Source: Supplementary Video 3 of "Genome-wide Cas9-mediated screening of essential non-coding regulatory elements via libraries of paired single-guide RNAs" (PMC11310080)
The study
The authors use pairs of CRISPR guide RNAs to delete non-coding regulatory elements from the genome of human cells and test what the elements do. One of them is PAX6_Tarzan (PAX6_Ta), an ultra-conserved element near the PAX6 gene. They deleted it in human embryonic stem cells and then put the cells through cardiomyocyte differentiation.

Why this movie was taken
It shows the bulk (not single-clone) PAX6_Ta knockout culture after cardiomyocyte differentiation. The cells are the NKX2-5 eGFP/w reporter line, in which GFP (green) is made when the cardiac marker gene NKX2-5 is expressed, so green marks cells committed to the cardiomyocyte fate. Single panel, GFP fluorescence channel only; cells without GFP are not marked. Companion videos show the unedited parental line (GFP and brightfield) and the knockout in brightfield. Frame interval, total duration and scale are not stated, and no clock or scale bar is visible in the frames supplied.

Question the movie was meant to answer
How are GFP-positive cells distributed in the knockout culture after differentiation, and do they move or beat over time and, if so, in what pattern?

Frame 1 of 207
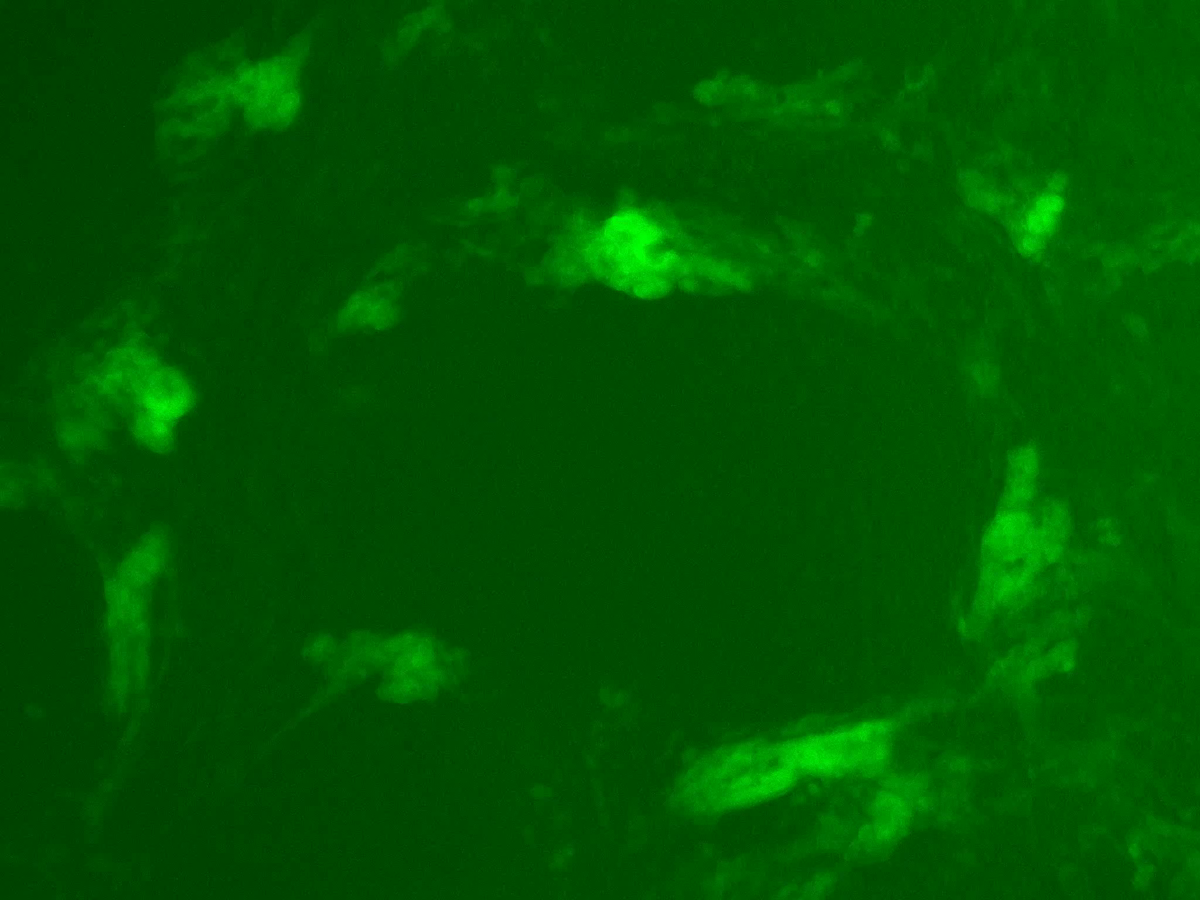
The culture contains human embryonic stem cells driven toward heart muscle, and in this knockout population only part of it has become NKX2-5-expressing cardiac tissue. GFP-positive cells form separate compact clusters and elongated strands, some with thin tapering extensions, covering roughly a fifth of the field around a broad central area with almost no GFP. The companion brightfield recording of this field shows that the centre is not bare dish: thinly spread, spindle-shaped, unmarked cells lie there in a whorl, while the brightest islands are thick, raised clumps. Brighter clusters may therefore owe much of their signal to cells stacked in depth, although stronger NKX2-5 expression is also possible.

NKX2-5 is a transcription factor switched on in cardiac progenitors and maintained in cardiomyocytes, so GFP reports commitment, not contractile ability. In working cardiomyocytes, each action potential lets in calcium, which triggers further release from internal stores and makes sarcomeres shorten. Gap junctions pass excitation between touching cells, so a connected sheet can beat together, while isolated islands can keep separate rhythms or be pulled passively by neighbours.

The experiment asks whether losing PAX6_Ta alters this outcome. In the parental companion movie, GFP-positive cells form a nearly continuous network over about 70% of the field, so this culture has made much less connected cardiac tissue. Because it is bulk, edited and unedited cells are probably mixed, and one field per condition cannot prove the cause. One frame cannot show beating; the test is whether clusters shorten and recoil rhythmically, and whether they do so together.

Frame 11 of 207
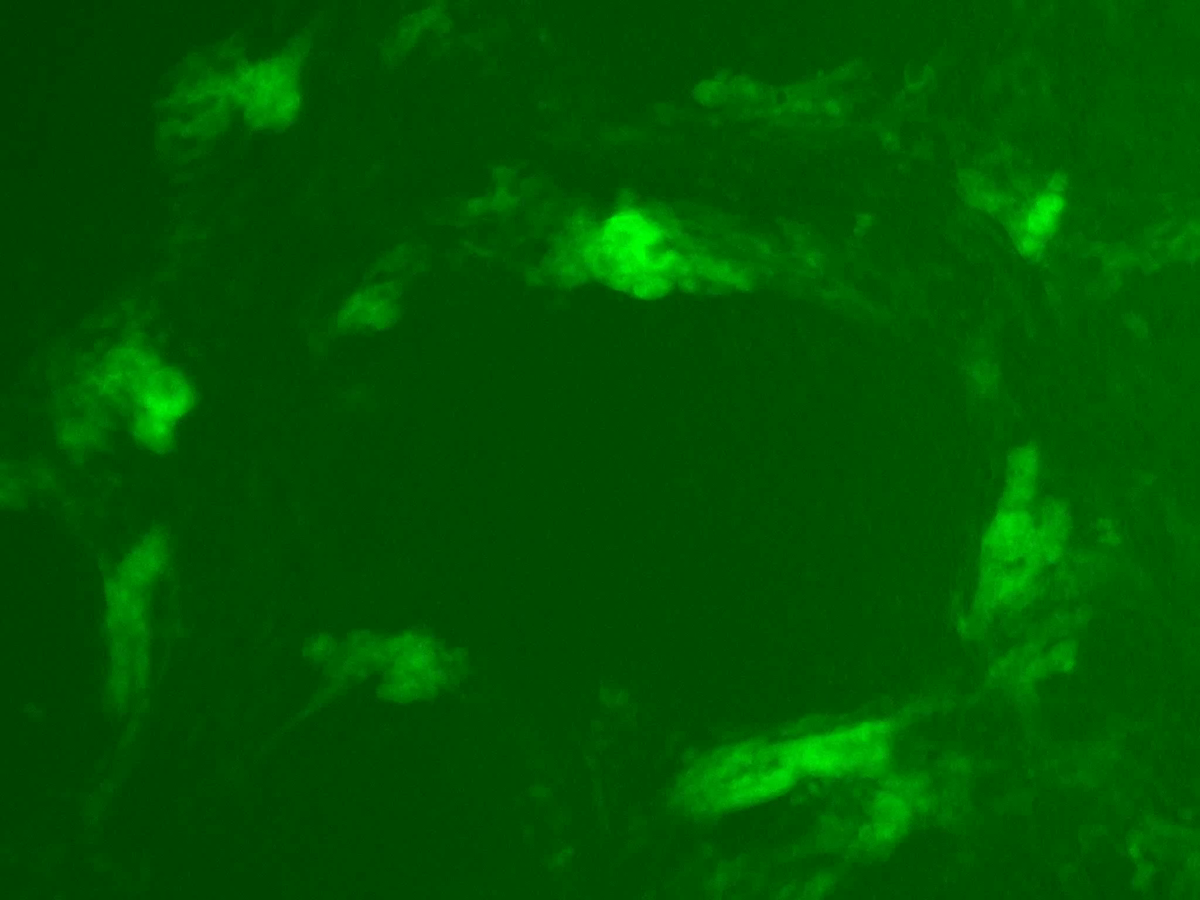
The NKX2-5-expressing clusters stay mechanically quiet over this interval. Each island and strand keeps its outline and position, including the fine extensions and the large cluster beside the GFP-poor area, and none shortens and recoils beyond the flicker between frames. In the parental companion movie, by contrast, some of the GFP-positive network visibly moves over any ten frames.

This does not yet show that the knockout cells cannot beat. Single cardiomyocytes derived from human stem cells have been recorded beating anywhere from about once a second to once every five seconds, resting for up to about four seconds in between (PMC3984432), as pacemaker currents slowly bring the membrane back to threshold. If the movie runs at ordinary video rate, which is not stated, ten frames could fall entirely within such a pause. The cells could also be committed to the cardiac fate but have sarcomeres or calcium handling too immature to produce visible shortening. The GFP cannot separate these options, because the protein is long-lived and does not follow calcium or voltage; only movement can.

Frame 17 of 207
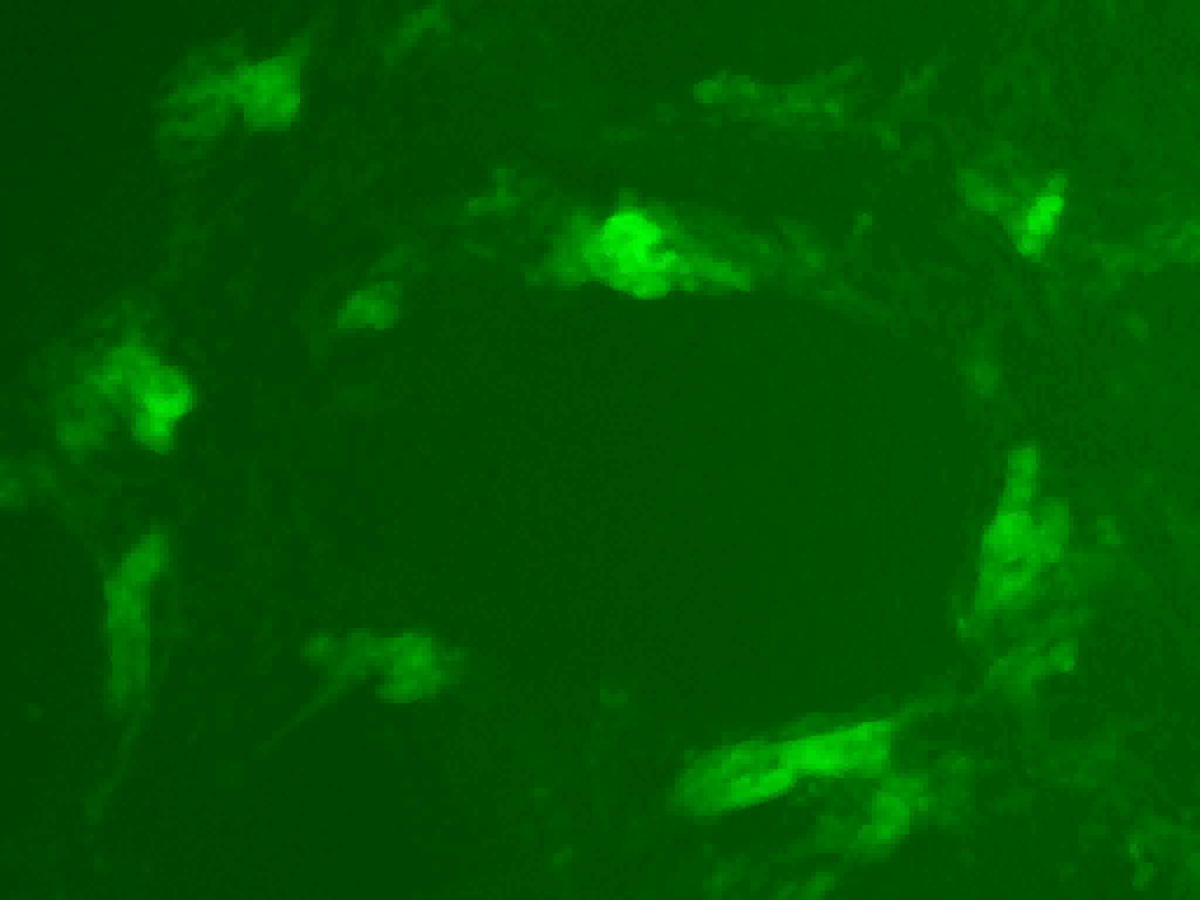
The NKX2-5-expressing tissue is still at rest. Every cluster and strand around the GFP-poor centre holds its position and length, and the tapered extensions keep their course. The faintest cells look coarser in the latest frame, but this is image compression, so it should not be read as lost GFP or rounding cells.

The stillness also says something about the unmarked cells. If they adhere to the GFP-positive islands, a strong contraction among them should tug those islands passively, and no island is displaced. The companion brightfield recording of this field, in which the unmarked cells can be seen, agrees: they do not move either. The islands are therefore not being held still against beating neighbours; no part of the tissue pulls visibly on another.

Seventeen frames without movement make very rapid beating less likely if the movie runs at ordinary video rate, but a slow rhythm with long rests remains possible. The two recordings together make a hidden contraction in unmarked cells an unlikely complication.

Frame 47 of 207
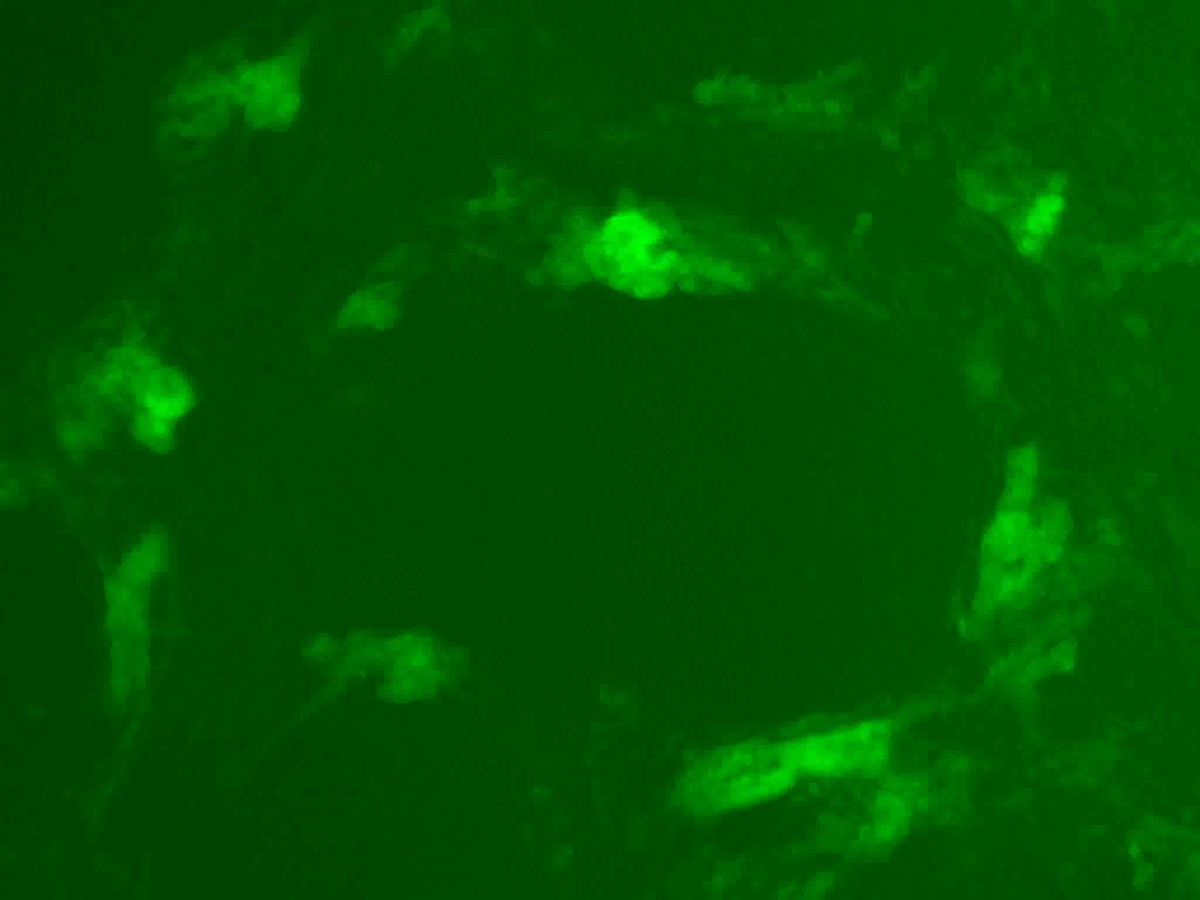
The NKX2-5-expressing tissue shows no contraction over these thirty frames. The islands around the GFP-poor centre, the long strand and the neighbouring cluster with its tapered extension all keep their length and position in every frame, with no drift that would suggest migration or a slow, sustained contraction. The extensions look fainter in the latest frame, but compression accounts for that better than retraction, since the cell bodies they leave have not moved.

Because no frame in between contains a twitch, the longer quiet stretch weakens the idea of frequent, strong beating. In the parental companion movie, two thirds of a beat cycle fits into thirty frames, and the GFP-positive network moves conspicuously. Another possibility is that the knockout cells generate force without visibly shortening: cardiomyocytes spread on rigid plastic are held by their adhesions, so weak, immature sarcomeres may raise tension with little displacement. GFP cannot report that tension or electrical activity. If the two movies were taken at a similar rate, the quiescence is a real difference from the parental culture, though its cause remains unexplained.

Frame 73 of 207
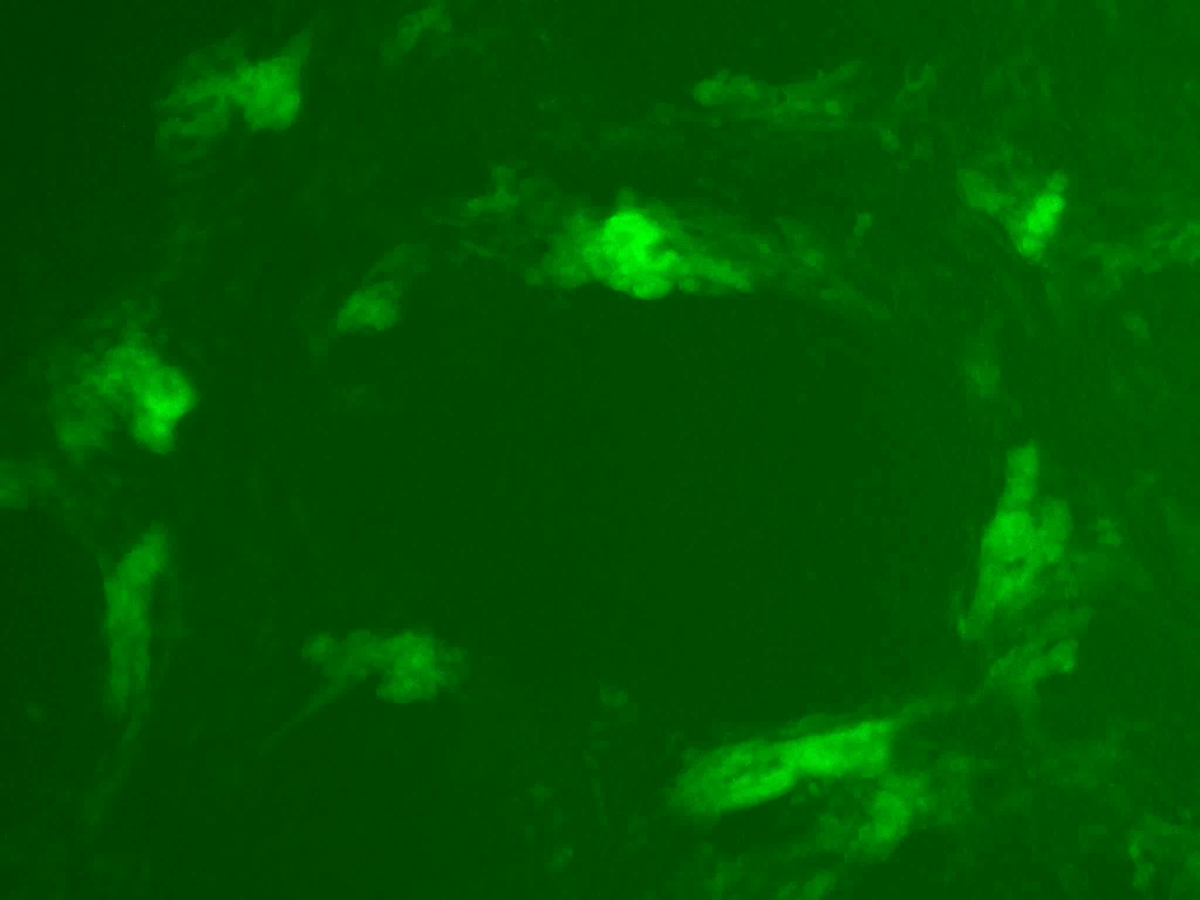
The NKX2-5-expressing tissue remains mechanically quiet, with no island shortening, recoiling or drifting. The fine extension from the cluster below the GFP-poor area is distinct again along its original course, which supports the earlier reading that it had faded through compression and had not retracted.

This stretch argues more strongly against beating. Single stem-cell-derived cardiomyocytes in other work took about 0.4 to 1 second to contract and relax (PMC3984432). At ordinary video rate, still an assumption, such a twitch would span ten or more frames, yet every frame since the last stop shows the same tissue shape. If frames were instead taken far apart, beating islands should appear at varied degrees of shortening, and they always match.

The cells are therefore probably beating rarely, too weakly to see, or not at all. Commitment to the cardiac fate without visible contraction could reflect immature sarcomeres or lack of pacemaker drive, but GFP cannot distinguish these or implicate PAX6_Ta.

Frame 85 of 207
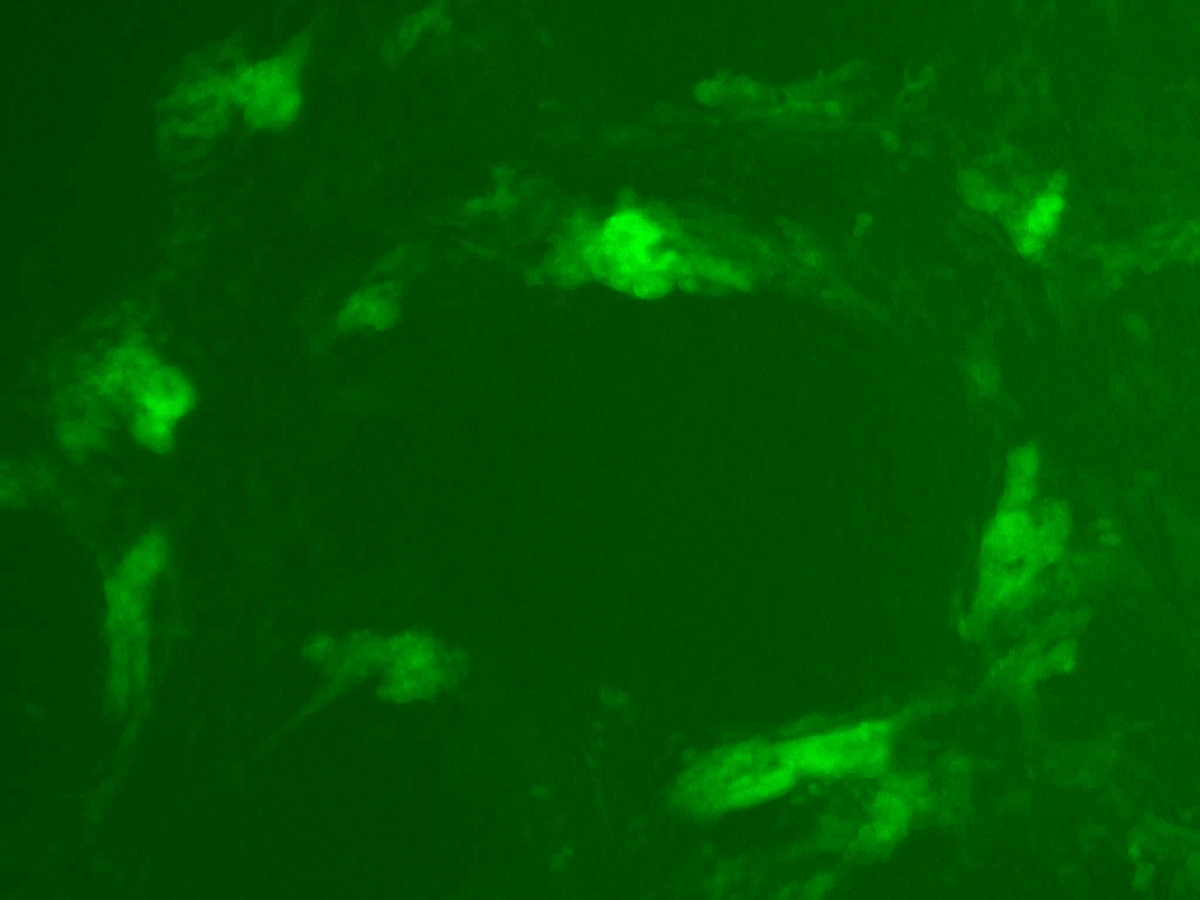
The NKX2-5-expressing tissue stays at rest, with no contraction or migration. The elongated strand beside the GFP-poor area is the most telling place to look: if its myofibrils run along its length, as is typical of elongated cardiomyocytes, shortening should draw its ends together, yet both ends and the trailing extension hold their positions.

The islands are also still at the same time. If each had its own pacemaker activity, their beats should fall at different moments, and at least one would probably have been caught by now. Shared silence therefore fits a culture-wide lack of visible beating, or a slow rhythm carried between islands through unmarked cells, which this channel cannot reveal. Because edited and unedited cells are probably mixed, the stillness may reflect the state of the whole differentiation and not the PAX6_Ta deletion itself.

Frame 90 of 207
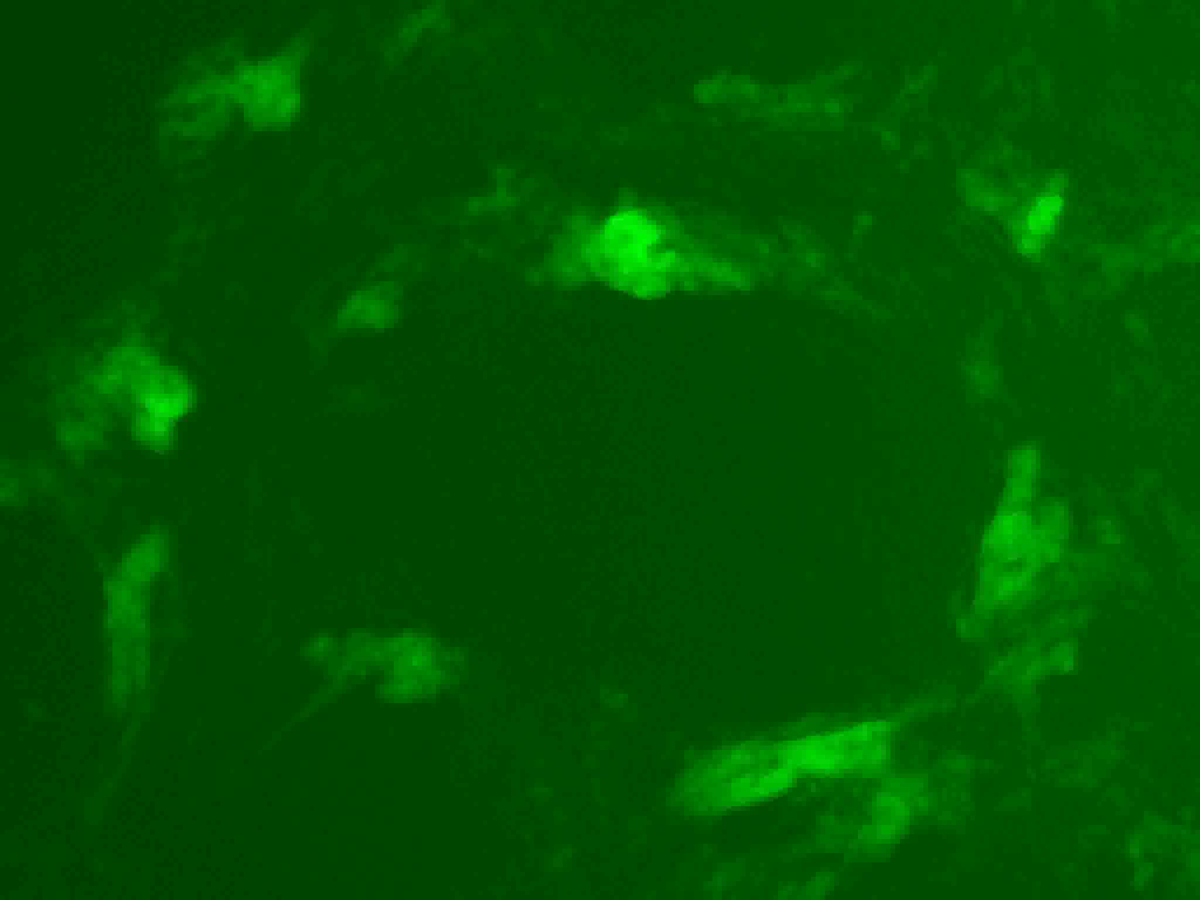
The NKX2-5-expressing tissue remains mechanically quiet: over these five closely spaced frames, the cluster with the tapered extension, the strand beside the GFP-poor area and the brighter islands all keep their outlines and spacing. The small, dim cells near the cluster look blurred in the latest frame, but the whole image has coarsened through compression, so this is not evidence that they lost GFP, detached or contracted.

The interval is too short to add much. If the movie runs at ordinary video rate, which is still an assumption, five frames cover about a fifth of a second, shorter than a single twitch in other stem-cell-derived cardiomyocytes, so the cells could simply be between beats. The stillness is consistent with cardiac-committed cells that beat rarely, too weakly to see, or not at all, and it gives no new reason to link that state to PAX6_Ta loss.

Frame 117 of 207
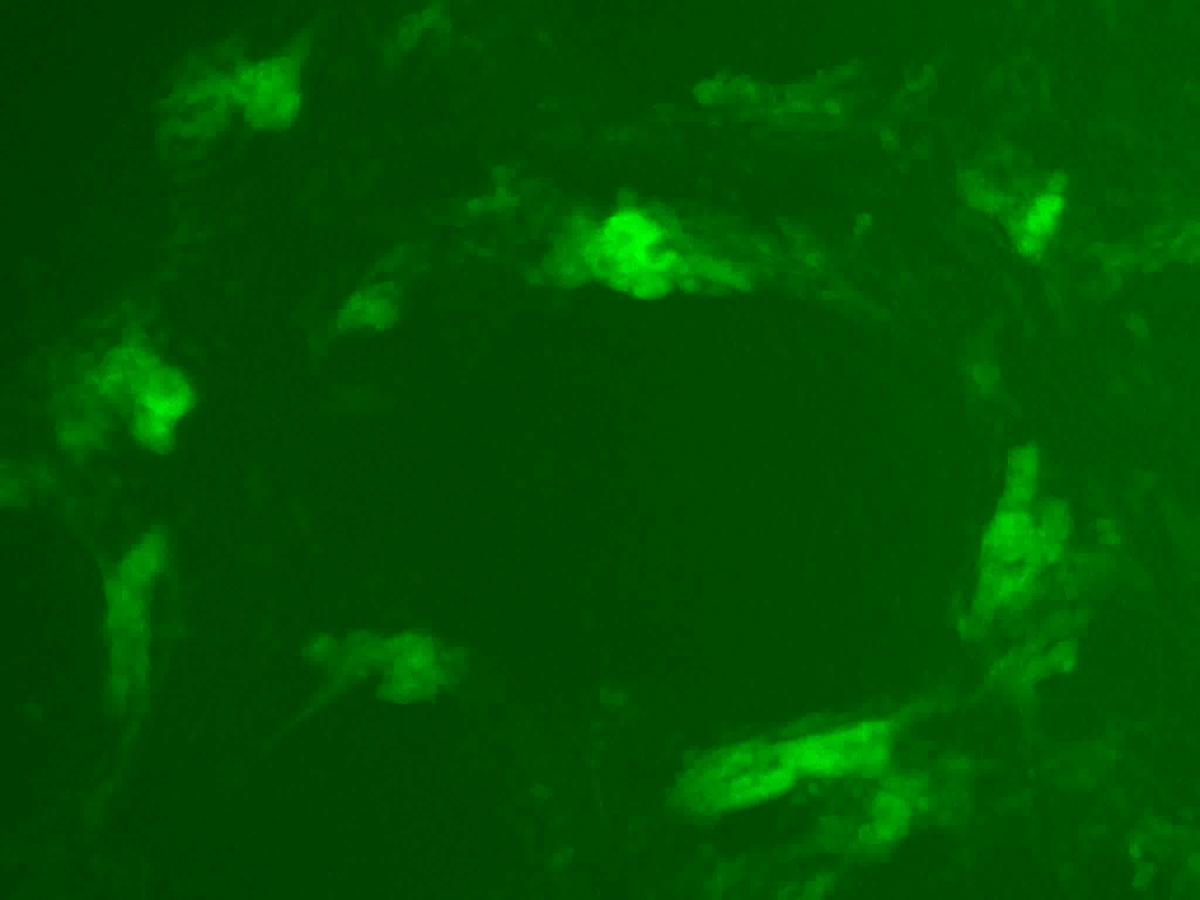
The NKX2-5-expressing tissue again shows no beating. The islands around the GFP-poor centre and the cluster with the tapered extension keep their outlines and spacing throughout, and the small dim cells near that cluster are resolved again in the same places, supporting the earlier view that they had neither detached nor lost GFP.

Contracting cells also thicken as they shorten, so a beat directed partly out of the dish plane should briefly change the focus or brightness of the thicker islands. No such pulse stands out here, although a small one could be hidden by compression. This makes movement along the viewing axis a less likely explanation for the stillness, leaving rare beats, very weak shortening or no contraction. More than half the movie has now passed without a visible beat, but this alone cannot separate an effect of PAX6_Ta loss from immature or inefficient differentiation.

